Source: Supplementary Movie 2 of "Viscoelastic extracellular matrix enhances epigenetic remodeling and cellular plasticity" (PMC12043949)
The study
The authors grow adult mouse ear fibroblasts on alginate hydrogels coupled to RGD adhesion peptides, varying the stiffness and stress relaxation of the gel, and test what these do to the nucleus, chromatin and cell reprogramming. In one model, fibroblasts carry doxycycline-inducible Brn2, Ascl1 and Myt1l to convert them into induced neuronal (iN) cells.

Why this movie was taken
It is part of the functional check of the iN cells. It shows calcium imaging of iN cells on a 2-kPa viscoelastic gel (probably the slow-relaxing type, used as the representative viscoelastic gel); a companion movie shows a 2-kPa elastic gel. Single greyscale panel of calcium-indicator fluorescence; the indicator is not named in the text available, nor is the exact culture day (functional tests are described around cultures of 3–4 weeks). There are 50 frames; the printed clock runs from 00:00:00 to 00:00:29, read as hours:minutes:seconds, so about 0.6 s per frame. No scale bar is given.

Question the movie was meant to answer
Does the calcium signal in these cells change over time, and if so in which cells and with what pattern?

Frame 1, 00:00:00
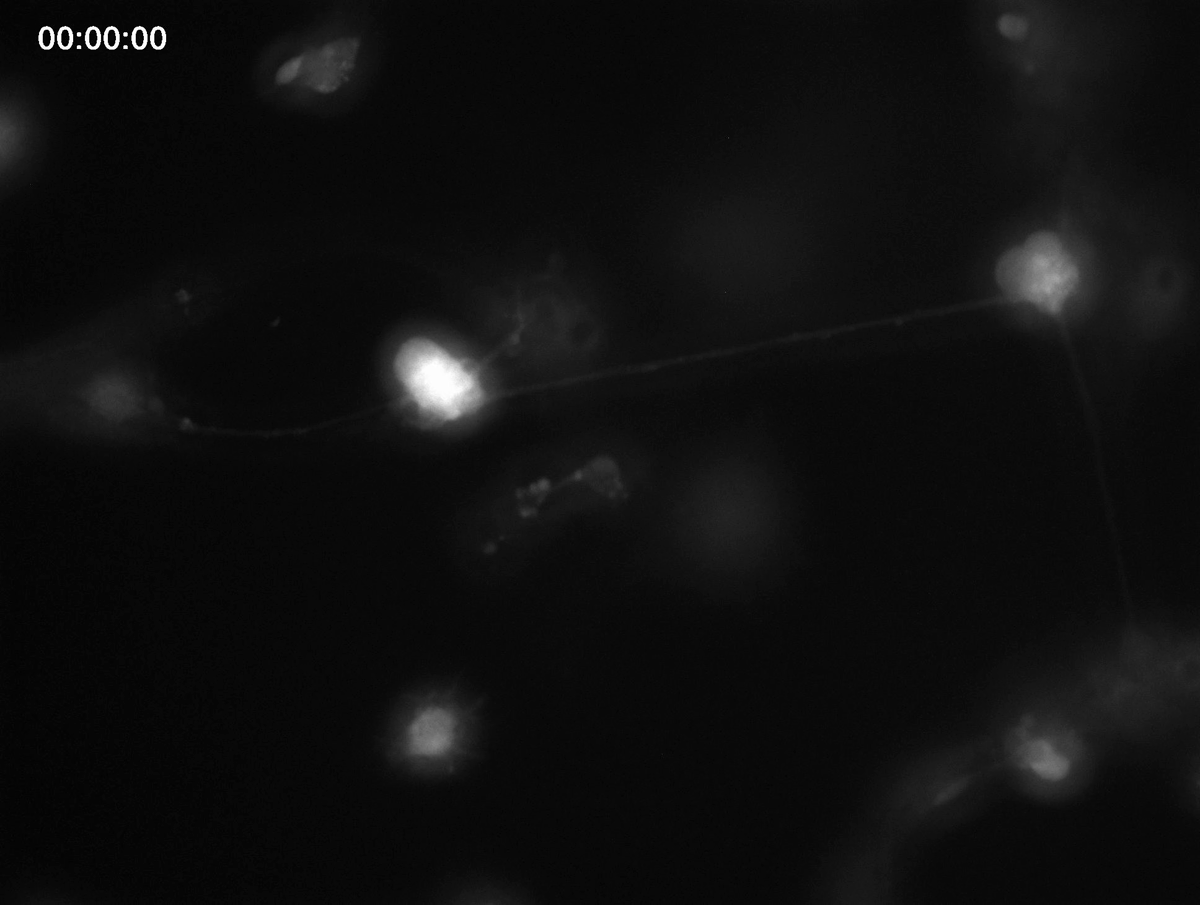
These are adult ear fibroblasts that Ascl1, Brn2 and Myt1l have been pushing toward a neuronal fate on a soft, stress-relaxing gel. Ascl1 is known from other work to open neuronal genes, with Brn2 and Myt1l supporting maturation and silencing of other fates. A working neuron holds cytosolic calcium near 100 nM; firing opens voltage-gated channels, calcium rushes in within milliseconds, and pumps and exchangers clear it over a second or so. At 0.6 s per frame, the indicator can report such transients but not single spikes, and store release in remaining fibroblasts could also raise calcium, usually more slowly.

At the start, several cells already have neuron-like form. The brightest has a compact soma and thin processes; one long, taut neurite spans the gap to a rounded, lobed soma or small cluster, from which another runs toward the cells below it. Which cell grew each neurite, and whether they form synapses, cannot be told. A separate round cell shows only short projections, while the beaded, fragmented cell near the bright soma is probably unhealthy. Faint, broad cells may be incompletely converted or out of focus.

The bright soma may be high in calcium, or simply thicker or more heavily loaded with indicator; only change over time will distinguish these.

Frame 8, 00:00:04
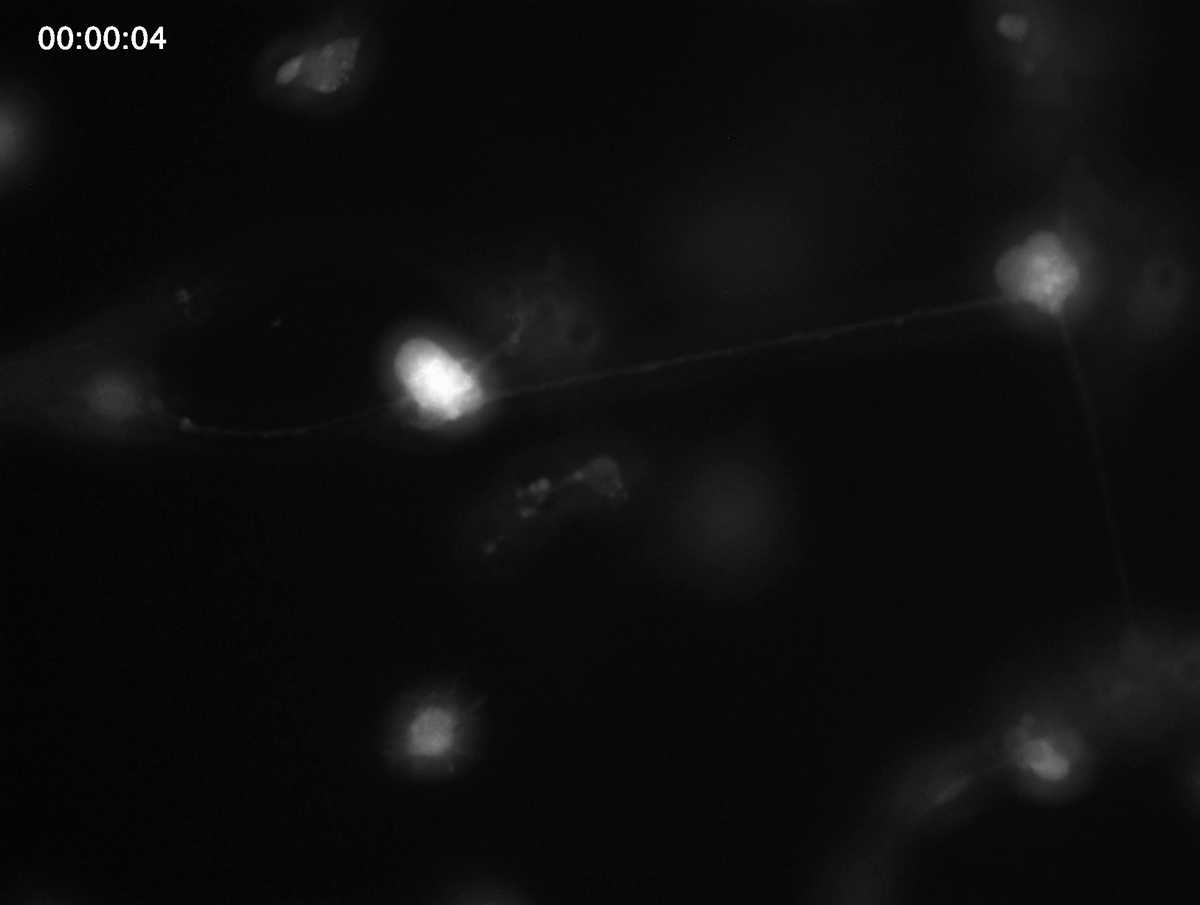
The bright soma is active: it fires, or at least takes in calcium abruptly, at about 3.6 seconds. Its signal first falls with a time constant near 1.5 seconds, as if pumps and exchangers were still clearing calcium from an event just before recording began. Then, between one frame and the next, its rounded end opposite the long neurite brightens by about 16%, and by 4 seconds it is already falling again. A rise within 0.6 seconds followed by clearance over a second or two is what a spike or short burst opening voltage-gated channels would give. Slow store release usually rises and falls more gradually: in striatal neurons such events last a median of 18 seconds (PMC3893197).

The rise is much weaker toward the neurite end of this body, about 5%. Either two cells are pressed together and one is firing, or one soma responds unevenly; near-saturation of its centre hides part of the response. The lobed soma shows no comparable rise, so nothing yet suggests that the two are coupled. The round cell only fades smoothly, by about 6%, which fits bleaching rather than falling calcium.

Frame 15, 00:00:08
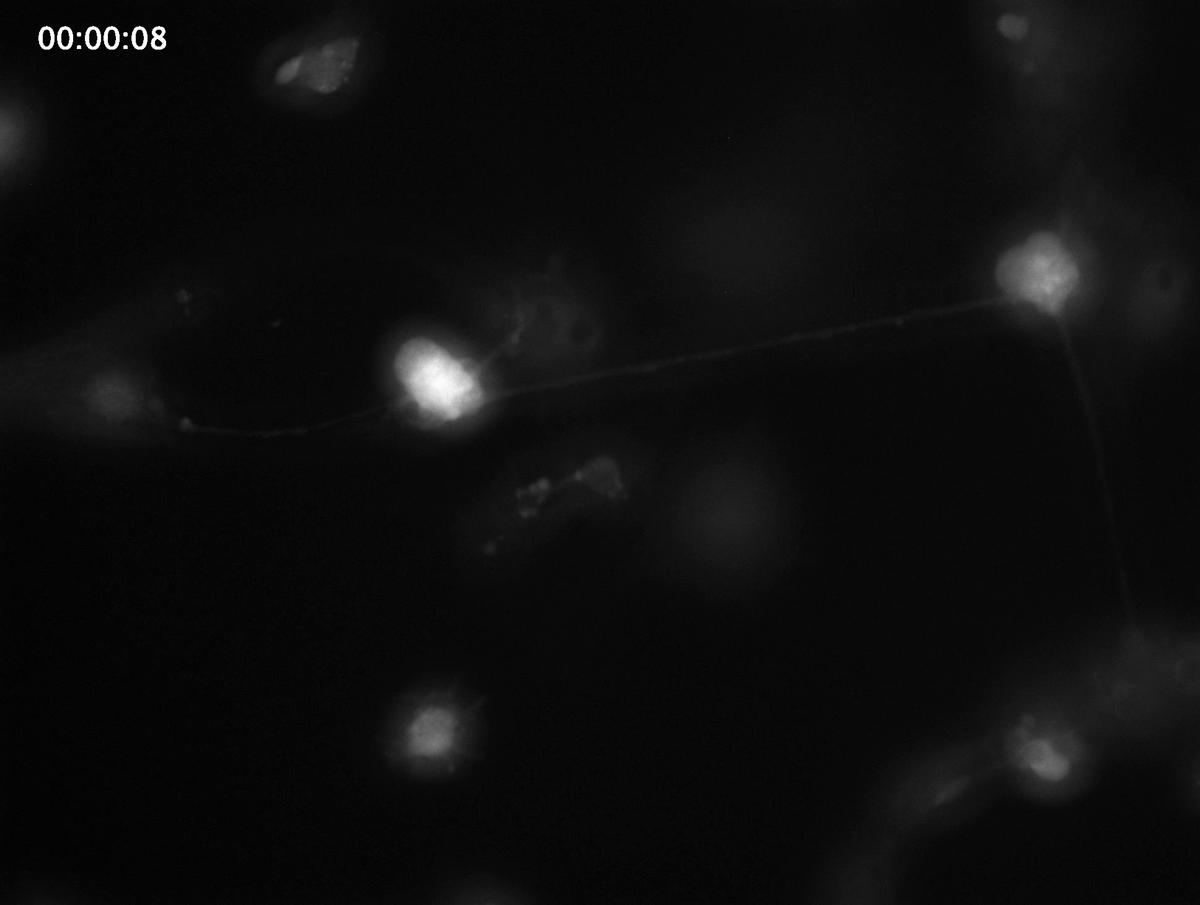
The bright soma clears its calcium and a second cell then fires. From 4 to about 7 seconds the bright soma declines toward its resting level, the curved decay expected as pumps and exchangers remove calcium and the indicator lets go of it. At about 8 seconds one lobe of the lobed body, the one facing the bright soma, brightens abruptly by about 12%, while its other lobes rise only 3–5%. This body is therefore probably a small cluster in which mainly one cell is active.

The neurite descending from this cluster brightens in the same frame along its whole visible length, so it probably belongs to the firing cell. In cultured sensory neurons, action potentials carry calcium signals along neurites (PMC4583387), but 0.6 seconds per frame is far too slow to show which way an impulse ran here. The long neurite and the bright soma do not rise with this event, so the two bodies are firing separately so far.

The round cell shows only slow fading. A ragged, isolated cell away from the network dips by a few per cent and partly recovers over several seconds; this is too slow and shallow to call firing, and movement or focus could cause it.

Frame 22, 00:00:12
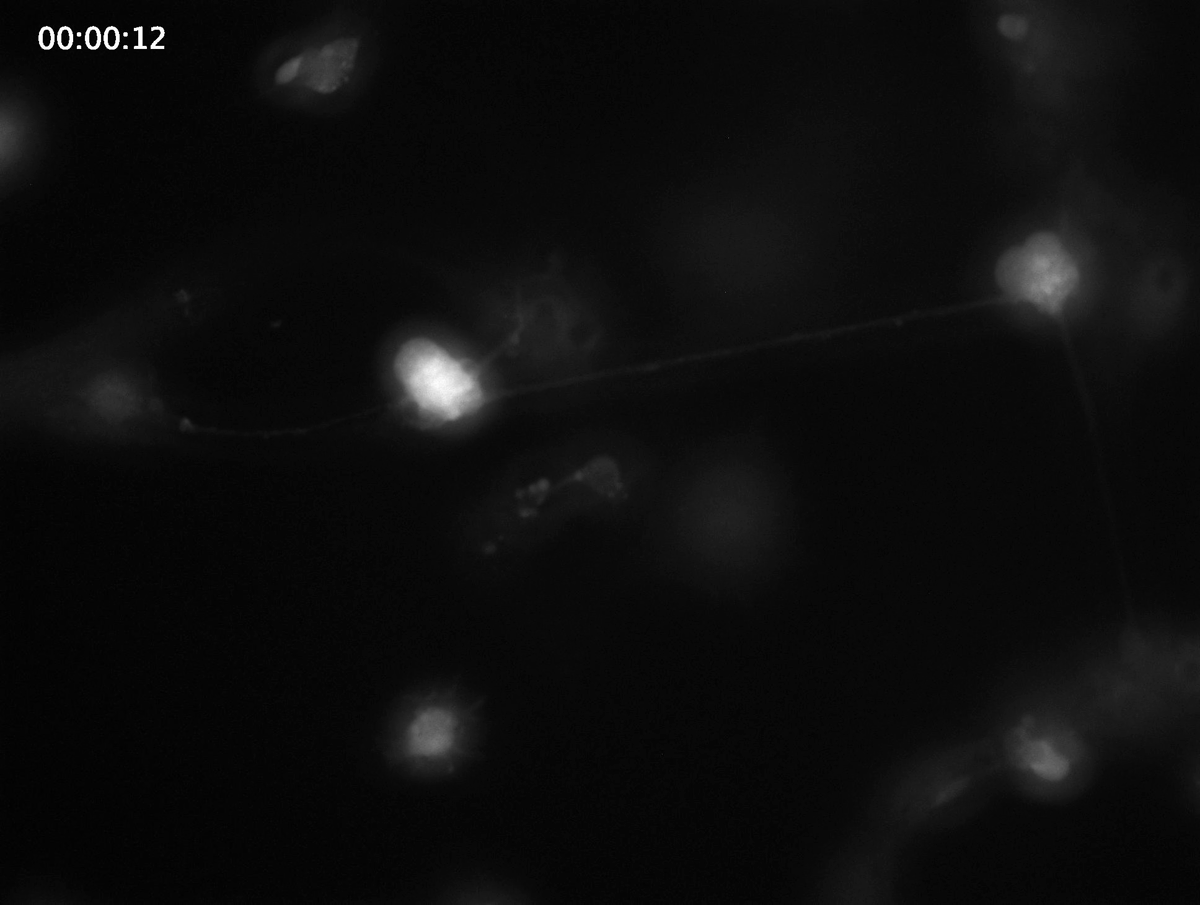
Two neighbouring cells now show separate calcium transients. The active lobe of the lobed body peaks at about 9 seconds, some 16% above its level before the event, then falls with a time constant near 2 seconds; its descending neurite peaks and fades with it. The dimming of this lobe and neurite by 12 seconds is therefore calcium clearance after firing, on top of steady bleaching. The rise spread over two frames may mean several spikes in a short burst, though one event straddling two exposures could look alike.

At about 10 seconds the bright soma fires again, rising about 17% in one frame in the same rounded end and decaying over roughly 1.6 seconds. This comes about 6.5 seconds after its previous rise.

The bright soma's rise follows the lobe's onset by about 1.8 seconds. That is far longer than the milliseconds of a fast synapse, and the lobe gives no second rise when the bright soma fires. One such sequence could easily be chance, so these look like two independently firing cells. The round cell shows no transient.

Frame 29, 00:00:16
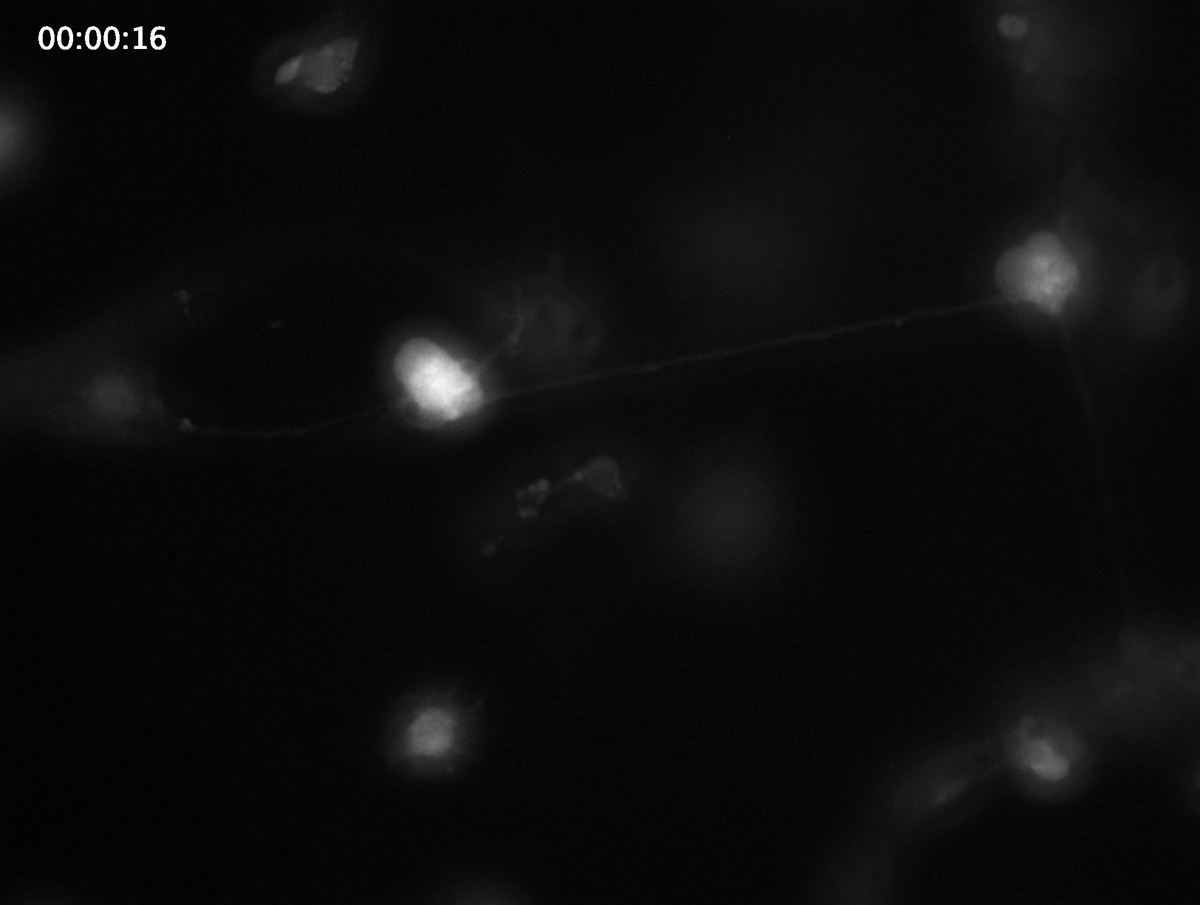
The active cells are between events from 12 to 16 seconds, and no new calcium rise appears in any soma or neurite. The bright soma finishes clearing the calcium from its rise at 10 seconds and settles to a nearly flat level. The active lobe of the lobed body also reaches its baseline, and its descending neurite fades with it.

The return to rest in both cells argues that their membranes and calcium pumps are working: entry was brief and removal complete enough to reset the signal. The bright soma's resting level nonetheless remains far above that of its neighbours, so its high brightness is not itself the transient. Heavier indicator loading, a thicker body or higher resting calcium could explain it.

The round cell, the beaded cell and the faint flat cells decline smoothly by a few per cent, as bleaching would cause, with no step in either direction. They have shown no sign of firing so far, unlike the two active bodies.

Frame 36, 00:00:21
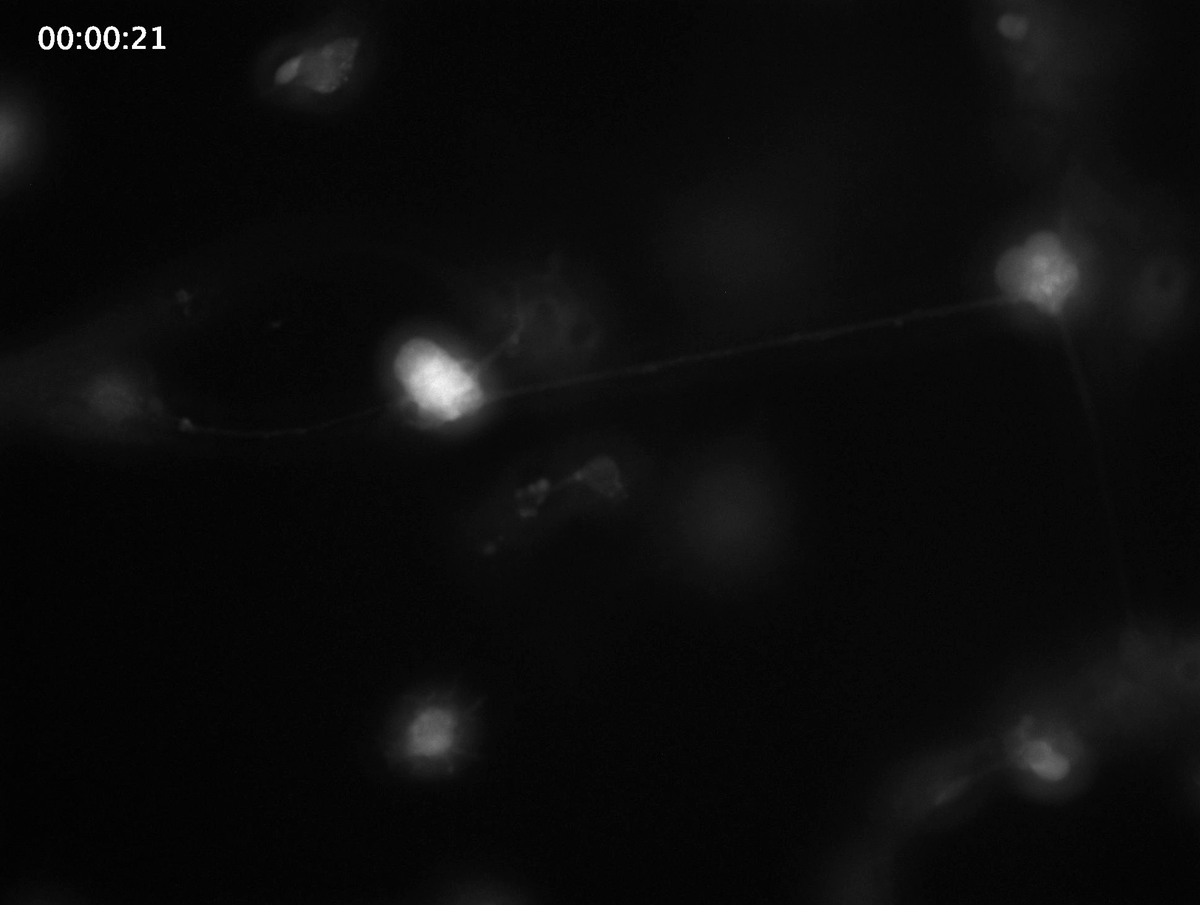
The bright soma fires again at about 18 seconds, after a pause of roughly 8 seconds. Its rounded end brightens by about 13% between consecutive frames and falls with a time constant near 1.2 seconds, almost back to rest by 21 seconds. The same end has responded each time with the same fast rise and slower decay, which makes repeated firing of one cell a better explanation than focus change or random flicker: either of those would affect the whole body or neighbouring cells too.

The lobed body stays at rest through this event. Two rises of the bright soma, at 4 and 18 seconds, have now passed without a comparable rise in it, and the one at 10 seconds came while it was already decaying. If the long neurite makes a synapse between them, it is not strong enough to drive a visible transient each time.

The round and faint flat cells still show only smooth fading. The ragged, isolated cell drifts down by about 5% over several seconds, with no abrupt onset; slow calcium change, movement or focus could each explain it.

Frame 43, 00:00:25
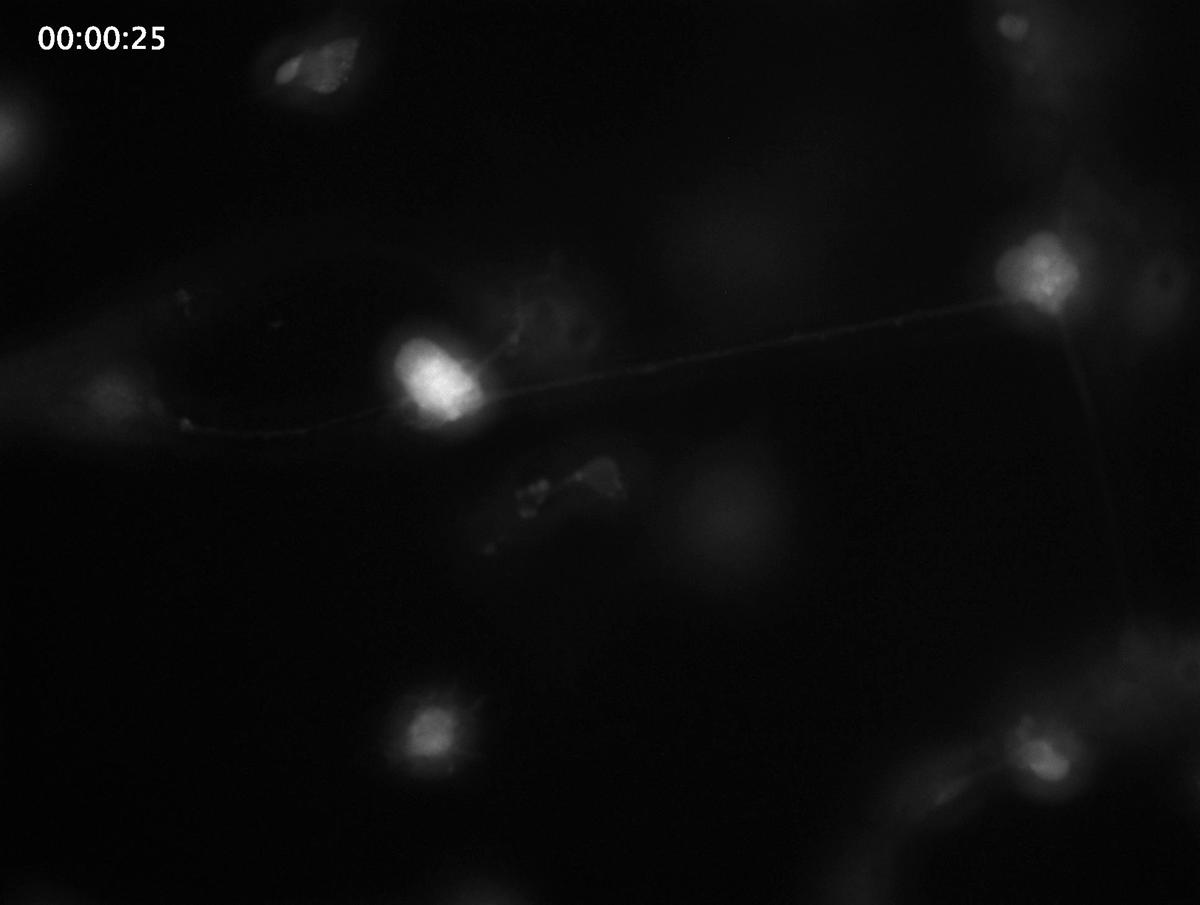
The bright soma fires once more at about 22 seconds, only 3.6 seconds after its previous rise. The rounded end brightens by about 12% in one frame and clears with a time constant near 1.4 seconds, reaching close to baseline by 25 seconds. Its earlier gaps were about 6.5 and 8 seconds, so the cell is firing irregularly rather than keeping a fixed rhythm. Irregular intervals would fit either an unstable membrane potential that drifts to threshold or occasional synaptic input; the calcium signal cannot tell these apart.

This rise is somewhat smaller than those at 4 and 10 seconds. Fewer spikes, partial recovery of channels after the short gap, or bleaching of the indicator are possible, but the difference is too small to choose between them.

The lobed body again does not respond. The round cell and faint flat cells remain without transients, so repeated activity belongs to a single body in this part of the recording. With no stimulus evident, it appears spontaneous.

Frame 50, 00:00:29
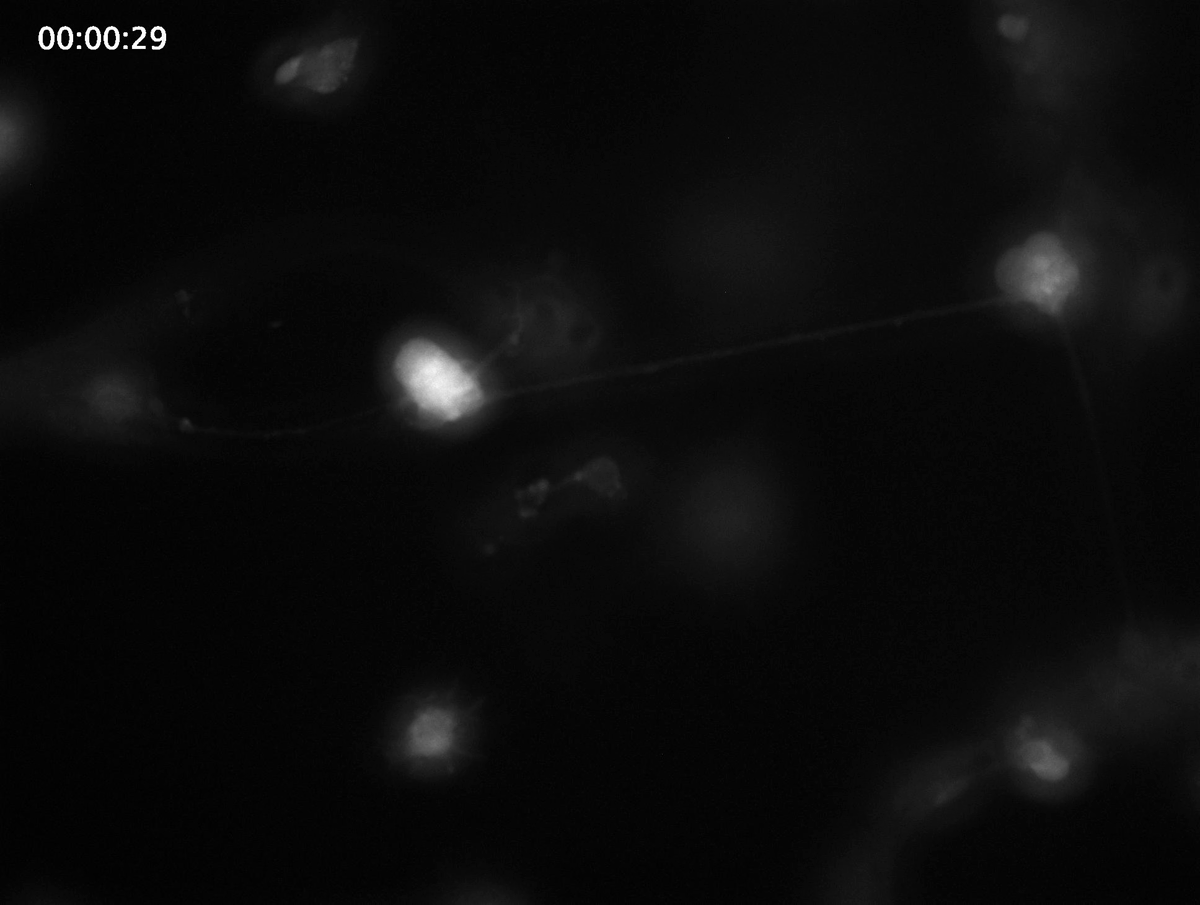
The bright soma rests for several seconds and is firing again as the recording ends. Its rounded end begins to rise at about 28.5 seconds and is some 19% above rest in the last frame, so the clearance phase is not seen. The two-step rise could be a short burst or an event that began late in one exposure. No other soma joins in; the lobed body and round cell only keep fading slowly.

Over 29 seconds the bright soma has therefore risen five times, at about 4, 10, 18, 22 and 28.5 seconds, while one lobe of the lobed body rose once, at about 8 seconds. Abrupt onsets and decays of one to two seconds make spontaneous spikes or bursts the likeliest cause, although without tetrodotoxin or an electrode this remains an inference. When the bright soma's five rises are averaged, the long neurite also brightens by about 3%, which suggests that it belongs to that cell. Neither body follows the other, so these cells show excitability but no demonstrated network coordination.

